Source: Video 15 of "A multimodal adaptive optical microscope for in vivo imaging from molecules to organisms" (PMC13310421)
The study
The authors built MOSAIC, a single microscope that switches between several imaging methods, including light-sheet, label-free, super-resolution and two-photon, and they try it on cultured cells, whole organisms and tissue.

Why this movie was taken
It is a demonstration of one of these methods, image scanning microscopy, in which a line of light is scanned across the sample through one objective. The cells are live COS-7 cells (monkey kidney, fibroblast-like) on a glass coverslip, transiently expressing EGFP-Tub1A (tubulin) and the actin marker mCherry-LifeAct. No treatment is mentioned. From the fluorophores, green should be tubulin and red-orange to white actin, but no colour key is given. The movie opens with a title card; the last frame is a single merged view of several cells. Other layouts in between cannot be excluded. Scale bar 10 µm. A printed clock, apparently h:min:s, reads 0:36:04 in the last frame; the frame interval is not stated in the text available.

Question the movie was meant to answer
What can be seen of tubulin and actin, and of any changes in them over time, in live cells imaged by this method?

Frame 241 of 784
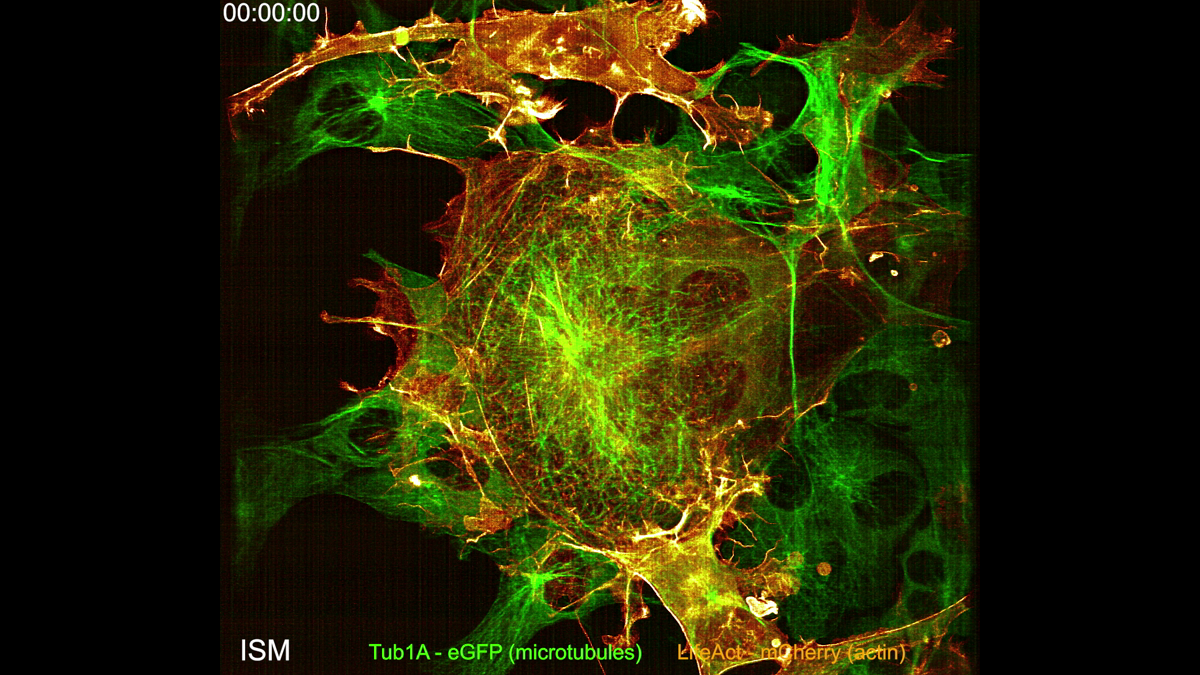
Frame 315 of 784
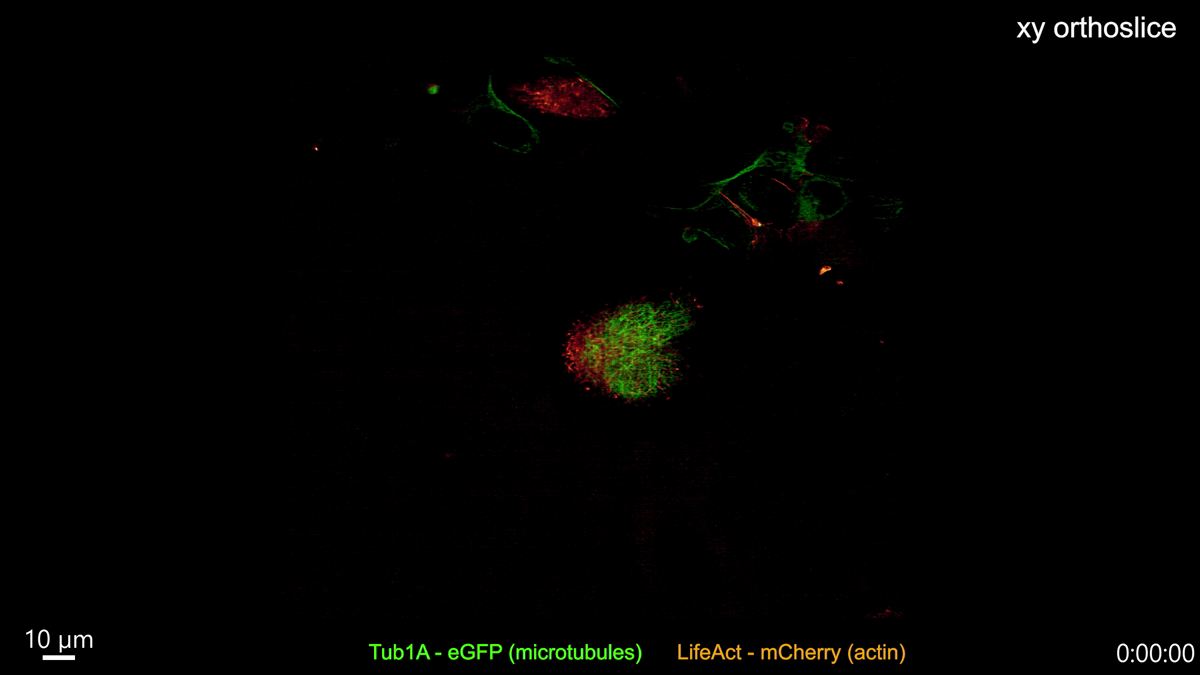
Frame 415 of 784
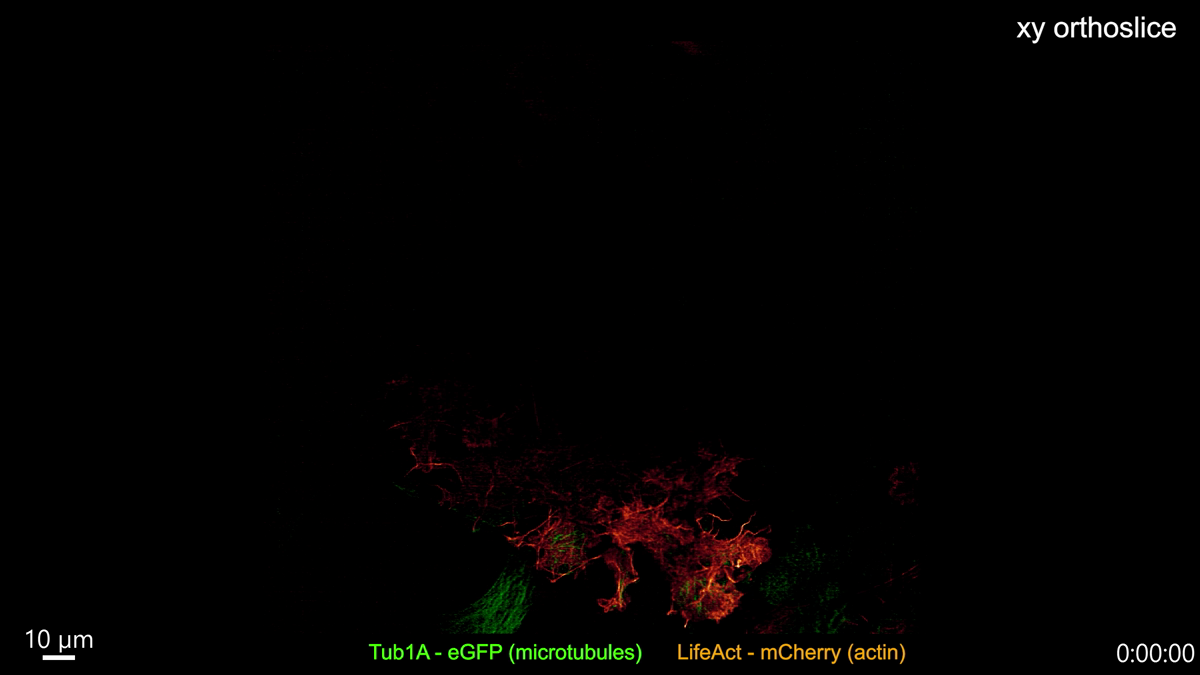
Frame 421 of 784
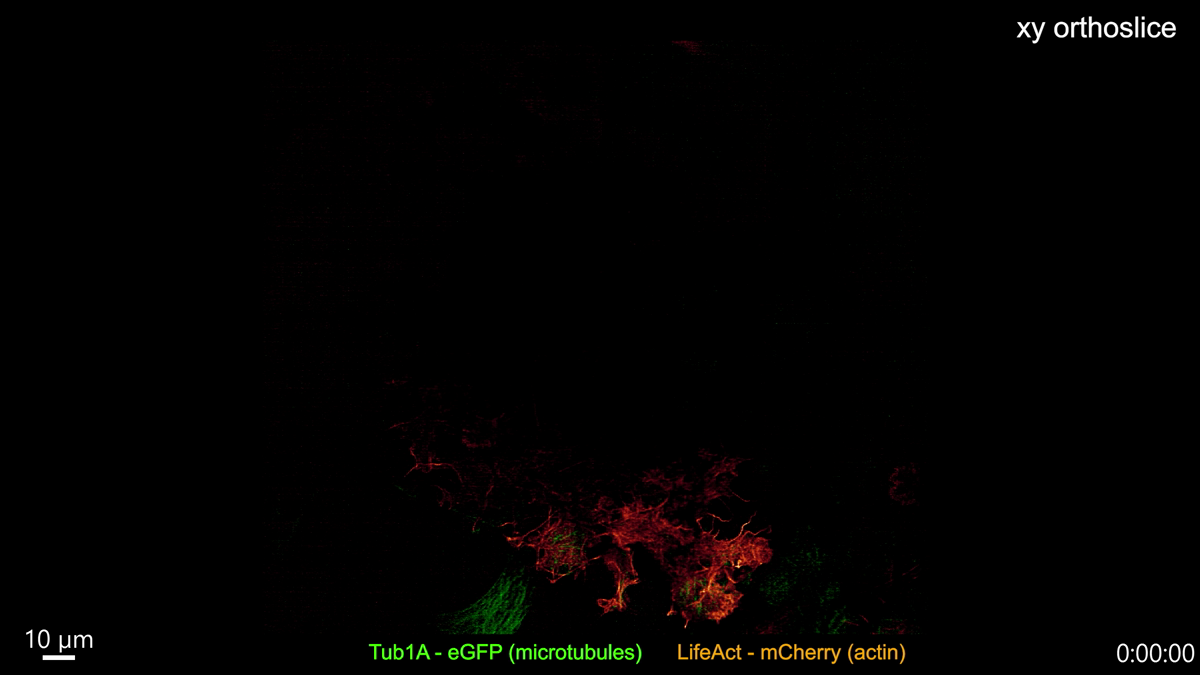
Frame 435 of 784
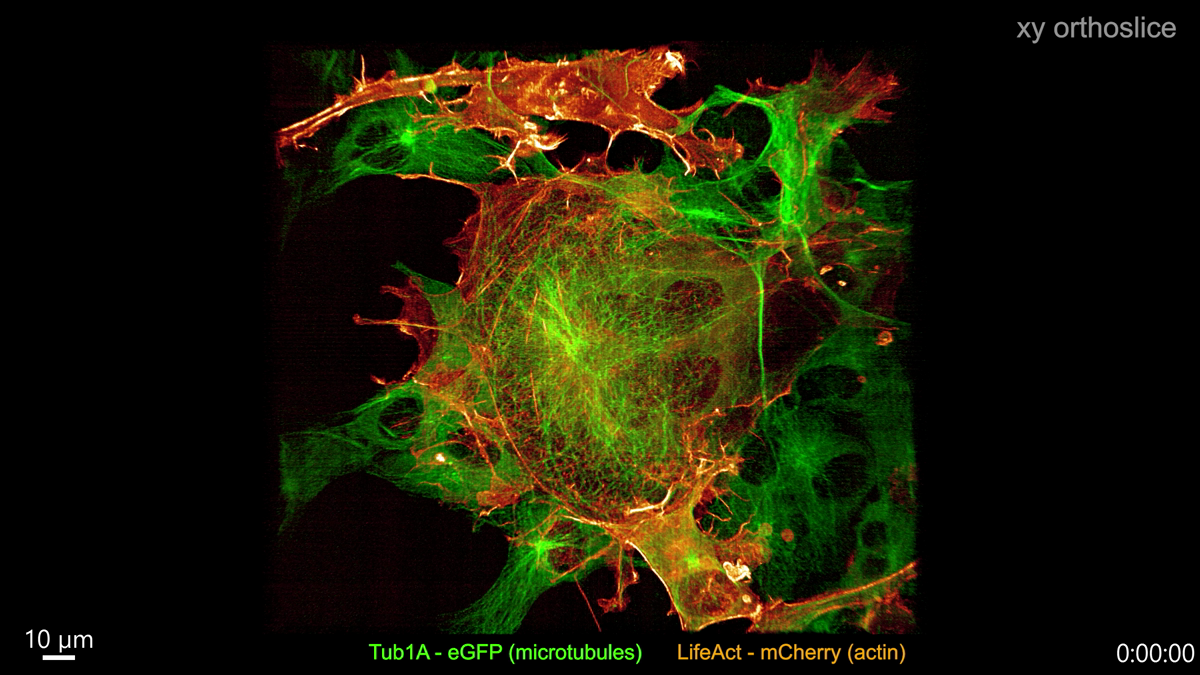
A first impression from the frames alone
Thin tubulin lines split both nuclear pairs along nearly the same axis. Seen: in mid-height sections a fine tubulin line separates the left and right lobes of the upper pair, and another separates those of the lower pair. The two lines are almost collinear, with the notch beside the microtubule focus between them. No LifeAct-lined border accompanies them. Inference: microtubules may be trapped in narrow clefts between closely pressed nuclei, or in deep nuclear envelope folds of fewer, lobed nuclei. The shared axis could reflect how the nuclei were arranged after a failed division or fusion, or microtubules could be indenting the nuclei.

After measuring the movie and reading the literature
Thin tubulin-filled clefts between crowded nuclear lobes
In one giant monkey-kidney cell, very thin tubulin-containing clefts run between four packed nuclear lobes, but tubulin-free bridges join some lobes, so they may be touching nuclei or deep folds of fewer nuclei, and smaller neighbouring cells show simpler versions of both.

What cannot be tested comes first. There is no DNA, lamin or membrane label, no drug, and one z sweep of one giant cell at one time point. Nuclear number, origin and any pushing by microtubules stay open.

The lines themselves are real. In 2 of 2 lobe pairs of that cell, fine tubulin lines separate left and right lobes in mid-height sections. Ridge height is median 31 grey levels against 1.2 inside lobes; 92% of rows exceed the control's 99th percentile. They are sheets that tilt with depth. A seam is very unlikely: the column test outside the cell is negative, yet it detects an injected seam of 10 grey levels. One short two-channel streak above the cell at the same column is local. The near-collinearity holds to 1-3 pixels in frames 341-359 and opens to about 2 µm lower down.

LifeAct is faint in the clefts rather than absent, 13 against 4.4 in lobes. Outer edges of the same cell read 26-94 in frames 363-371, so a cell boundary is unlikely.

The layout is not simply two split pairs. The two left lobes share a tubulin-free neck 2-3 µm wide in frames 351-369, and the two upper lobes join or touch in frames 347-359, though this depends on smoothing. Both lines are then the right-hand face of the connected left lobes, and the shared axis needs no special division plane.

Neighbours in the same volume show both simpler forms. In one, a tubulin line from the microtubule focus crosses the nucleus low down but is absent from mid-nucleus higher up, so it is a groove in one bilobed body. In another, two round bodies lie side by side with a thin tubulin line between. This makes the giant cell less special and leaves pressed nuclei (48%) and folded nuclei (45%) nearly even.

No other opened movie has a COS-7 tubulin volume. The passages read in the paper do not mention this cell's nuclei. Supplementary Fig. 22 shows the field in actin only, and Figs 3 and 5 show other samples. The nearest published biology is PMC13672370: after mitotic slippage in RPE-1 cells, microtubules but not actin accumulate at nuclear invaginations and help form them. What remains new is one arrangement in one untreated cell, so interest is low.

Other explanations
1. Scan or stitch seam (about 1-2%). For: near-vertical; local two-channel streak at x 660 above the cell. Against: curvature and depth-dependent tilt; column test negative and able to detect a 10-level seam.
2. Cell-cell boundary (about 4%). For: faint LifeAct, 13 against 4.4 in lobes. Against: outer edges of the same cell are 2-7 times stronger, clefts open into common cytoplasm. No membrane label.
3. Microtubules actively indent a soft nucleus (about 15%, sub-case of folds). For: focus in the left notch, dense tubulin wedge at right; a neighbour's cleft points at its microtubule focus; precedent PMC13672370. Against: passive filling looks the same; no test possible here.
4. Failed division, mitotic slippage or cell fusion as origin: cannot be told; none observed.

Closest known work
Nearest: PMC13672370 (opened). RPE-1 tetraploid cells after mitotic slippage: microtubules but not actin accumulate, in thick bundles, at nuclear invaginations; nocodazole makes nuclei more regular. Same: tubulin-rich, actin-poor indentations. Differs: DNA label, induced slippage, drug tests; here thin sheets in an untreated COS-7 cell of unknown ploidy and history. Left as new: only this arrangement in one cell, two near-collinear clefts among four lobes with partial bridges.
PMC12174318 (opened): microtubule-dependent nuclear envelope invaginations in BRCA1-deficient MEFs given PARP inhibitor; same feature type, different treatment.
PMC554097 (opened): binucleate cells after failed cytokinesis; passages read do not address tubulin between nuclei.
PMC516025, PMC9243388 (listing only, a check, not opened): cytoskeleton and nuclear lobulation; nuclear folds.

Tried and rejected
First seam tests lacked a positive control; added in 34. First lobe control contaminated by cytoplasm, rebuilt in 17. First connectivity test put seeds on dark nucleoli, corrected in 25; still depends on smoothing, since wider blur erases the clefts. Time-lapse frames look like projections with microtubules over the lobes, so persistence of the clefts could not be tested. Literature searches found no report of this exact arrangement, but searched titles and abstracts only. The Video 5 file did not contain the ER movie its legend describes.

